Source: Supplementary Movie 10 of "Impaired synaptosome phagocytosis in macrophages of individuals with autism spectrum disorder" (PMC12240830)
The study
The authors differentiate blood monocytes from adults with autism spectrum disorder and typically developed (TD) adults into macrophages with GM-CSF or M-CSF, feed them synaptosomes purified from human iPSC-derived excitatory neurons, and measure uptake by time-lapse fluorescence microscopy.

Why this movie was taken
It belongs to a knockdown experiment on CD209, a cell-surface pattern recognition receptor. M-CSF macrophages from one TD donor (TD10) were transfected with CD209-targeting siRNA on day 3 and collected on day 6; non-targeting-siRNA and sham-treated cells are in separate movies. Synaptosomes carry pHrodo Red, a protein-binding dye that fluoresces more in acidic surroundings such as phagolysosomes. This is a single panel in grey, the Texas Red channel only (label TxsR); the phase-contrast view is a separate movie. 20x objective, 800 x 600 pixels; one image every 9 min for 90 min, starting immediately after synaptosomes were added. No clock is printed. Scale bar 10 µm.

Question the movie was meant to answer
How does the pHrodo signal in CD209-siRNA-treated macrophages behave over 90 min with synaptosomes, and how does it vary between cells?

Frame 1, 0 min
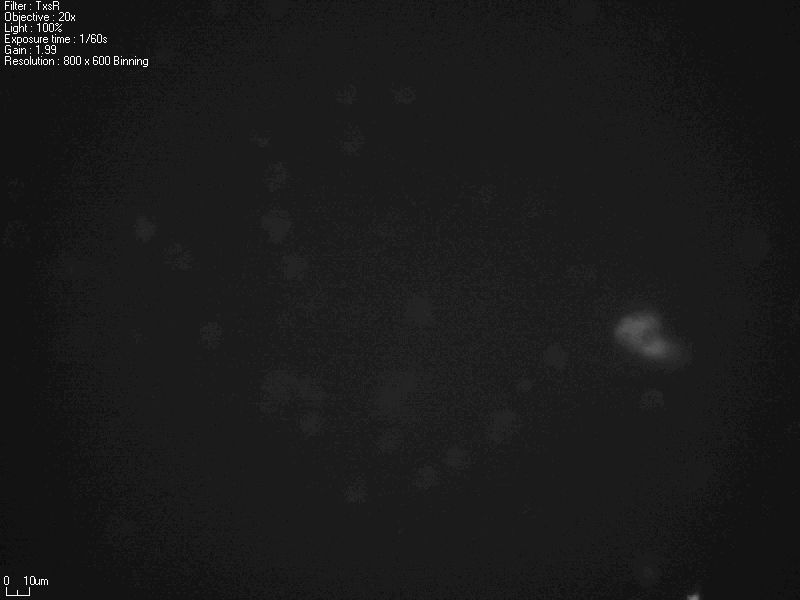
These are human macrophages, differentiated from blood monocytes with M-CSF, at the moment they first meet synaptosomes, the pinched-off, resealed nerve terminals of iPSC-derived neurons. A macrophage normally binds such cargo through surface receptors, wraps it in an actin-driven cup and seals it into a phagosome. Proton pumps and fusion with endosomes and lysosomes then acidify that compartment. The pHrodo bound to synaptosome proteins brightens as pH falls, so a rising signal reports engulfment followed by acidification, not binding alone. CD209 is a C-type lectin that recognises mannose- and fucose-bearing glycans (PMC8709943), and siRNA against it tests whether it contributes to uptake. Other receptors could compensate, and the knockdown probably varies between cells; CD209 itself is not visible here.

At this point the macrophages show almost no acidified cargo. Many appear only as faint, roundish bodies about 10 µm across, barely above background, which probably reflects autofluorescence plus weak pHrodo at neutral pH. The one much brighter, irregular body, some 30 µm long, is too bright too early to be ordinary new uptake. In the companion phase-contrast view it coincides with a large granular cell and a paler rounded body pressed against it, so a dying or autofluorescent cell is more likely than a free synaptosome aggregate. The rest provide a low baseline for judging later uptake.

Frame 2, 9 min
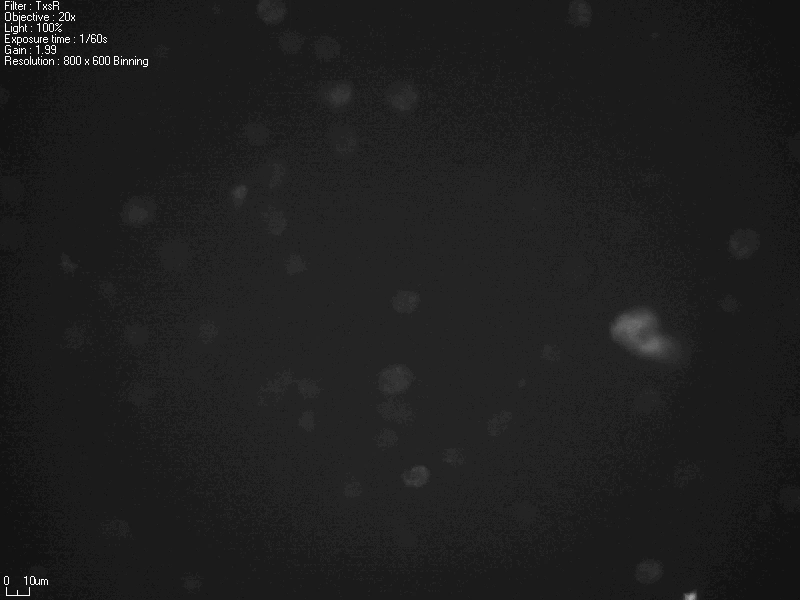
A few macrophages may have begun to engulf and acidify synaptosomes, but the response is small and uneven. The clearest candidates are several rounded cells, about 10-15 µm across, that now stand out above background. One in the lower centre has a patchy signal, with brighter areas inside the cell, as expected if pHrodo cargo is gathering in early phagosomes. Many neighbours remain almost as faint as at the start. In other macrophages phagosomes can begin acidifying within minutes of engulfment (PMC9184625), so this timing is plausible.

Part of the gain is probably not uptake: the background has also risen, several cells that were faint blurs now have sharper edges, suggesting they settled or came into focus, and the large bright body has itself gained roughly a quarter. The leading cells have risen several-fold, too much for that shared gain alone. Uneven knockdown could contribute to the differences between cells, but so could chance contact with synaptosomes. The large bright body stays in place, supporting the view that its signal predates ordinary uptake.

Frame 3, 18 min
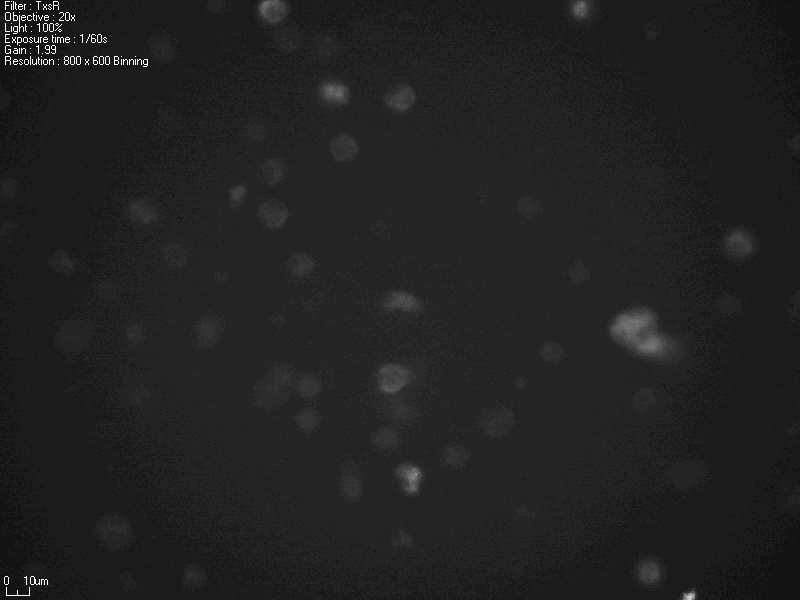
Acidified cargo is now building up in many of these CD209-siRNA macrophages, so uptake is clearly under way. Several cells have brightened while the background around them and the large bright body have hardly changed, which makes stray signal a weaker explanation than at 9 min. The lower-centre macrophage now holds small bright foci and has gone from rounded to lobed. These foci are probably clusters of phagosomes whose proton pumps are lowering the pH around the pHrodo-labelled cargo. In a macrophage near the centre the signal has stretched from round to elongated as it brightened. The phase-contrast view shows that this cell already had thin side processes at 9 min, so its cargo-filled region has probably extended through an already spread cell.

The response remains very uneven: a few cells near the upper edge and centre lead, many gain only a weak, diffuse signal, and one on the left has barely changed or even dimmed. CD209 knockdown therefore does not abolish uptake here, perhaps because of residual CD209 or other receptors. Whether it slows uptake needs the control movies.

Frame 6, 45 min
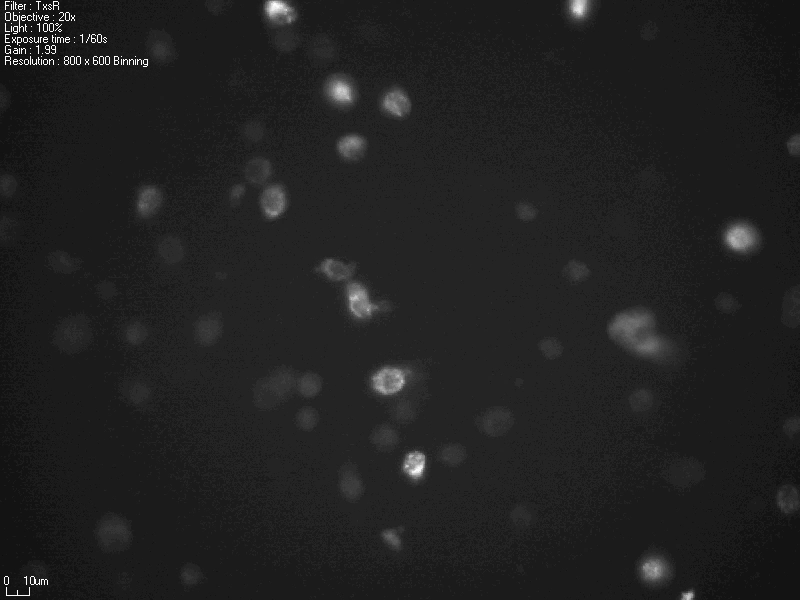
The responding macrophages have gone from early uptake to substantial loading with acidified cargo. Their pHrodo signal has risen strongly since 18 min, while the background and the large bright body have not, so brighter illumination cannot explain it. In the cell just below centre, granular signal now surrounds a darker middle, probably phagosomes crowded around the nucleus. The lower-centre cell is packed with bright foci and has become compact again. Continued engulfment and further acidification of earlier cargo could both contribute.

Two macrophages near the centre have crawled about 13-17 µm toward each other while brightening and now lie against one another. One trails a small, faint process on the side it came from, probably a retracting tail or bleb, so cargo-laden cells remain motile.

More cells have joined in, including two at upper left, yet many neighbours remain faint. About ten broad, granular cells seen in the phase-contrast view show no detectable signal and keep their places. The population is thus separating into strong, weak and apparently non-responding cells. Uneven knockdown is one possibility, but some of the weak or dark cells may be unhealthy, less phagocytic or, where blurred, out of focus.

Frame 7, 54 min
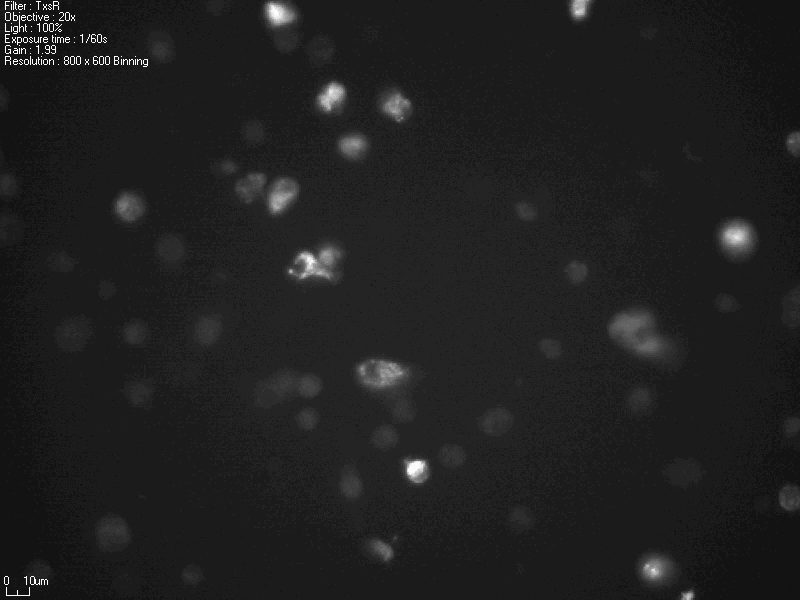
The loaded macrophages are now mainly remodelling and migrating, with acidified cargo still accumulating in some of them. The cell just below centre has stretched to about 20-25 µm, and its pHrodo granules extend along the body around a dark, rounded area, probably the nucleus. This suggests that phagosomes are carried along as the cell spreads.

The central pair has shifted up and left. One cell is now flattened, with intense signal around a dark gap and along a drawn-out edge, while its partner is rounder and blurrier. Which is which is uncertain after 9 min, but one probably crawled over 20 µm. Concentrated phagosomes or further acidification could explain the brighter regions.

Near the upper-left cluster, a previously faint macrophage has moved, become lobed and gained patchy signal, roughly doubling in total, perhaps starting uptake late. Many other faint cells remain fixed and dim, so weak signal often accompanies little movement. They hold their places closely instead of drifting, which argues against loose attachment and favours low activity, alongside possible uneven knockdown. Some bright cells are stationary too, so motility is not required for loading.

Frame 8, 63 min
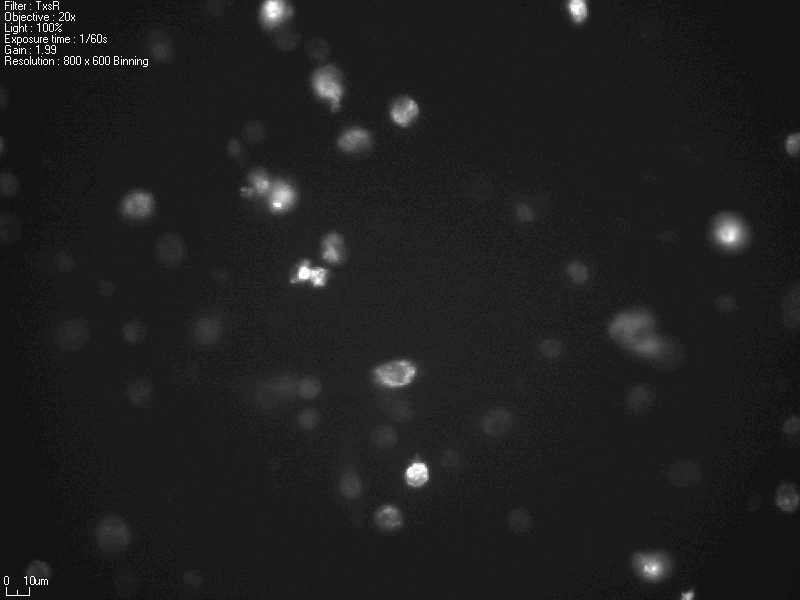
The loaded macrophages are contracting and repositioning their cargo as they move, so brighter spots now partly reflect crowding of phagosomes as well as new uptake. In the central pair, the flattened cell has pulled in to a compact, two-lobed body and its dark gap has closed. Its intense signal could come from phagosomes packed together, further acidification, or both. Its partner has separated slightly and elongated.

In the upper-left cluster, the lobed late responder has brightened and extends a small signal-bearing process, strengthening the case for late uptake. Its rounder neighbour has gained one intense focus, perhaps merged or clustered phagosomes, or a large acidified particle.

A cell near the top has moved about 6 µm, trailing a granular process that is probably its retracting tail. Near the bottom, what is probably the same cell has moved about 14 µm and rounded up. One faint cell has also moved roughly 8 µm, so weak signal does not always mean inactivity, though most dim cells remain fixed.

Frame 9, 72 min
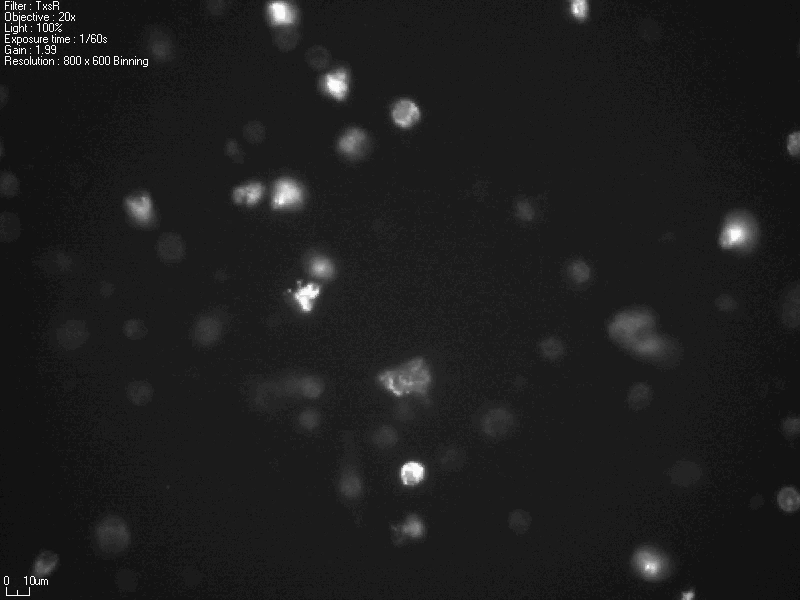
Cargo-loaded macrophages are mostly crawling and changing shape, while the weak responders stay weak. The lobed late responder in the upper-left cluster has moved about 6 µm toward the side of its small process, left its neighbour and brightened. That process was therefore probably a leading protrusion, and the patchy gain supports continued late uptake or acidification.

Near the top, a macrophage has drawn in its granular process and become compact and brighter, as expected of a retracted tail; packing of phagosomes could explain much of the gain. The cell just below centre shows the opposite: it has spread into a triangle over 20 µm wide, and its granules look dimmer and more dispersed, probably because a thinner cell spreads its phagosomes out.

The central pair has moved about 10 µm back downward, reversing its earlier drift, which suggests exploratory crawling. Small granules sit beside the brighter cell, perhaps in thin processes. Most dim cells remain fixed and faint, so the split between strong and weak responders persists.

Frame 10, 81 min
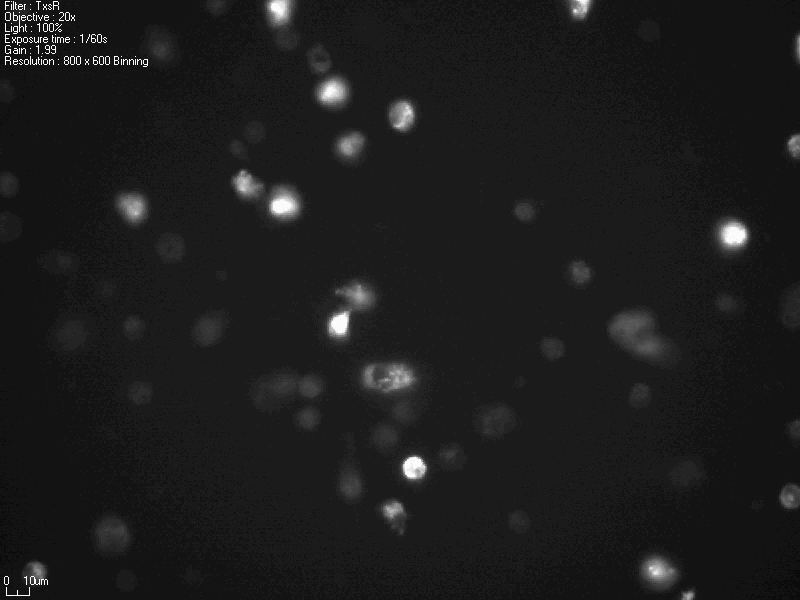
The central pair of loaded macrophages has crawled together, by roughly 18-20 µm down and to the right, about 2 µm/min and faster than in the previous interval. Their spacing is nearly preserved, so they may be adhering or following the same cue. The brighter cell has drawn its scattered granules into a compact body with a point toward its partner. The partner has a tapered process on the side it came from, probably a retracting tail.

The spread cell below centre has narrowed into an oblong, and its granules again surround a dark rounded area, probably the nucleus or possibly a large vacuole. The late responder has reshaped and extended toward its neighbour, whose signal is now concentrated in one intense mass. Phagosome crowding, further acidification or a focus change could explain this.

One or two faint macrophages, including one near the top, show slightly patchier signal, perhaps late uptake. Most dim cells and the large bright body are unchanged, so the uneven response persists.

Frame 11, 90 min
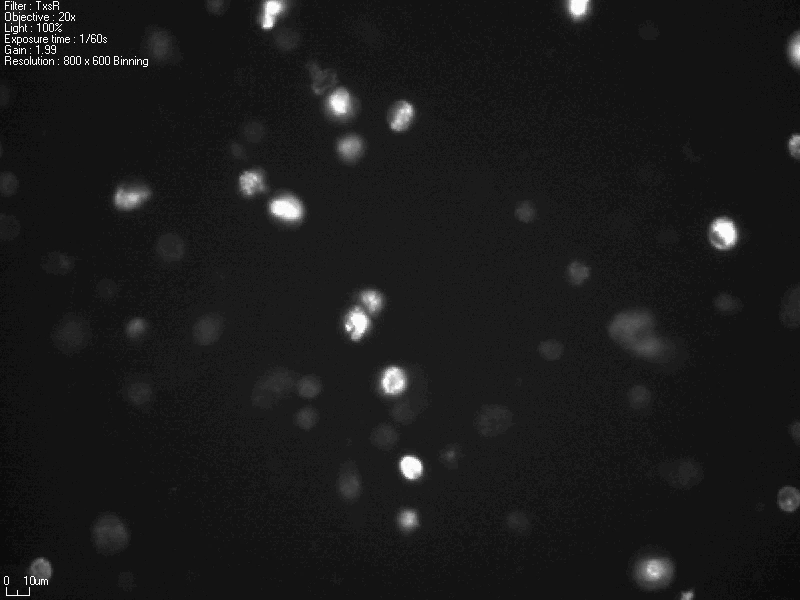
The loaded macrophages end the sequence mostly by pulling in and rounding up, which packs their acidified cargo together. In the cell below centre the cargo-filled body has contracted from about 24 to 12 µm across and brightened sharply, its granules now ringing a dimmer middle. Its mean signal rose by about three quarters while its whole-cell signal rose only about 5%, so most of this gain is phagosome crowding, with little sign of new uptake.

The central pair has moved another 6-9 µm, still pressed together at nearly the same spacing as before. The partner's tapered process is gone, supporting a retracted tail. The late responder has become rounder and more granular, consistent with many separate phagosomes.

Near the top, a faint macrophage has crawled about 8-9 µm toward a bright neighbour, become lobed and gained some signal, so low signal is not simply immobility. One dim cell on the left has about doubled its signal, perhaps from late uptake or focus.

Most dim cells remain dim. After 90 min, these siRNA-treated macrophages still acidify cargo, but very unequally; any knockdown effect needs the controls.

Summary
Macrophages engulf synaptosomes into phagosomes and acidify them, and pHrodo brightens as the pH falls. At 0 min the macrophages were barely above background. A few were possibly brighter at 9 min, and by 18 min uptake was evident, with patchy signal and small foci. By 45-54 min the responders were heavily loaded, with granules often surrounding a dark area that was probably the nucleus. Many neighbours stayed dim, and about ten broad granular cells visible in phase contrast showed no detectable signal.

From 54 to 90 min several loaded macrophages crawled, spread and contracted, and a late responder gained granular signal. The cell below centre spread and looked dimmer at 72 min, then was compact and bright at 90 min with almost the same total signal, so brightness partly reflects how tightly phagosomes are packed. At 90 min, bright compact cells sat among many persistently dim ones. The large bright body was visible from the start and coincides with a large, immobile granular cell. It gained about a quarter by 9 min and lost a similar fraction between 18 and 90 min without blurring, as the background also fell; bleaching or weaker illumination is more likely than defocus.

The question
In CD209-siRNA macrophages the pHrodo signal rises from near baseline at 0 min, clearly by 18 min and strongly by 54 min, and remains high in responders at 90 min. The rise is very uneven: at 90 min roughly 19 of about 44 detectable cells are bright, many stay dim, some show nothing, and a few brighten late (54-90 min). The movie answers the descriptive question clearly for visible signal, but only partly for uptake itself, because acidification, focus and cell shape also affect brightness, and the brightest cells reach the display ceiling from 54 min. The non-targeting and sham movies show a similar rise and a similar spread from bright to dim to dark cells, so uneven knockdown is not needed to explain the variation. Total signal levelled off after 72 min here and kept rising in both controls, but with one field each, different cell numbers and clipped signal, this cannot show that CD209 knockdown reduces or delays uptake. That needs replicate fields and CD209 levels in single cells.

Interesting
First, the dim macrophages may be a distinct state: dying, less phagocytic or less active. They moved a median of about 0.5 µm per 9 min, against about 1.7 µm for bright cells, and kept their places, so loose attachment is unlikely. The persistent split is clear, but its cause is uncertain. A viability dye and CD209 staining of the same cells after imaging would separate the possibilities.

Second, cell shape changes apparent signal. The cell below centre looked dim when spread (72 min) and bright when compact (90 min) while its total signal stayed nearly constant. I am confident that packing contributes, though focus and further acidification could too. Z-stacks with a pH-insensitive second label on the synaptosomes would distinguish cargo amount, pH and geometry. Summed whole-cell signal is safer than peak brightness.

Third, the two central loaded macrophages approached, lay against each other by 45 min and then travelled together to 90 min, with an unlabelled cell close beside them. This could reflect adhesion, a shared cue or chance; with one pair, confidence is low. Tracking many cells with a membrane dye, with and without synaptosomes, would test whether loading changes motility or contact, and whether cargo ever passes between cells.

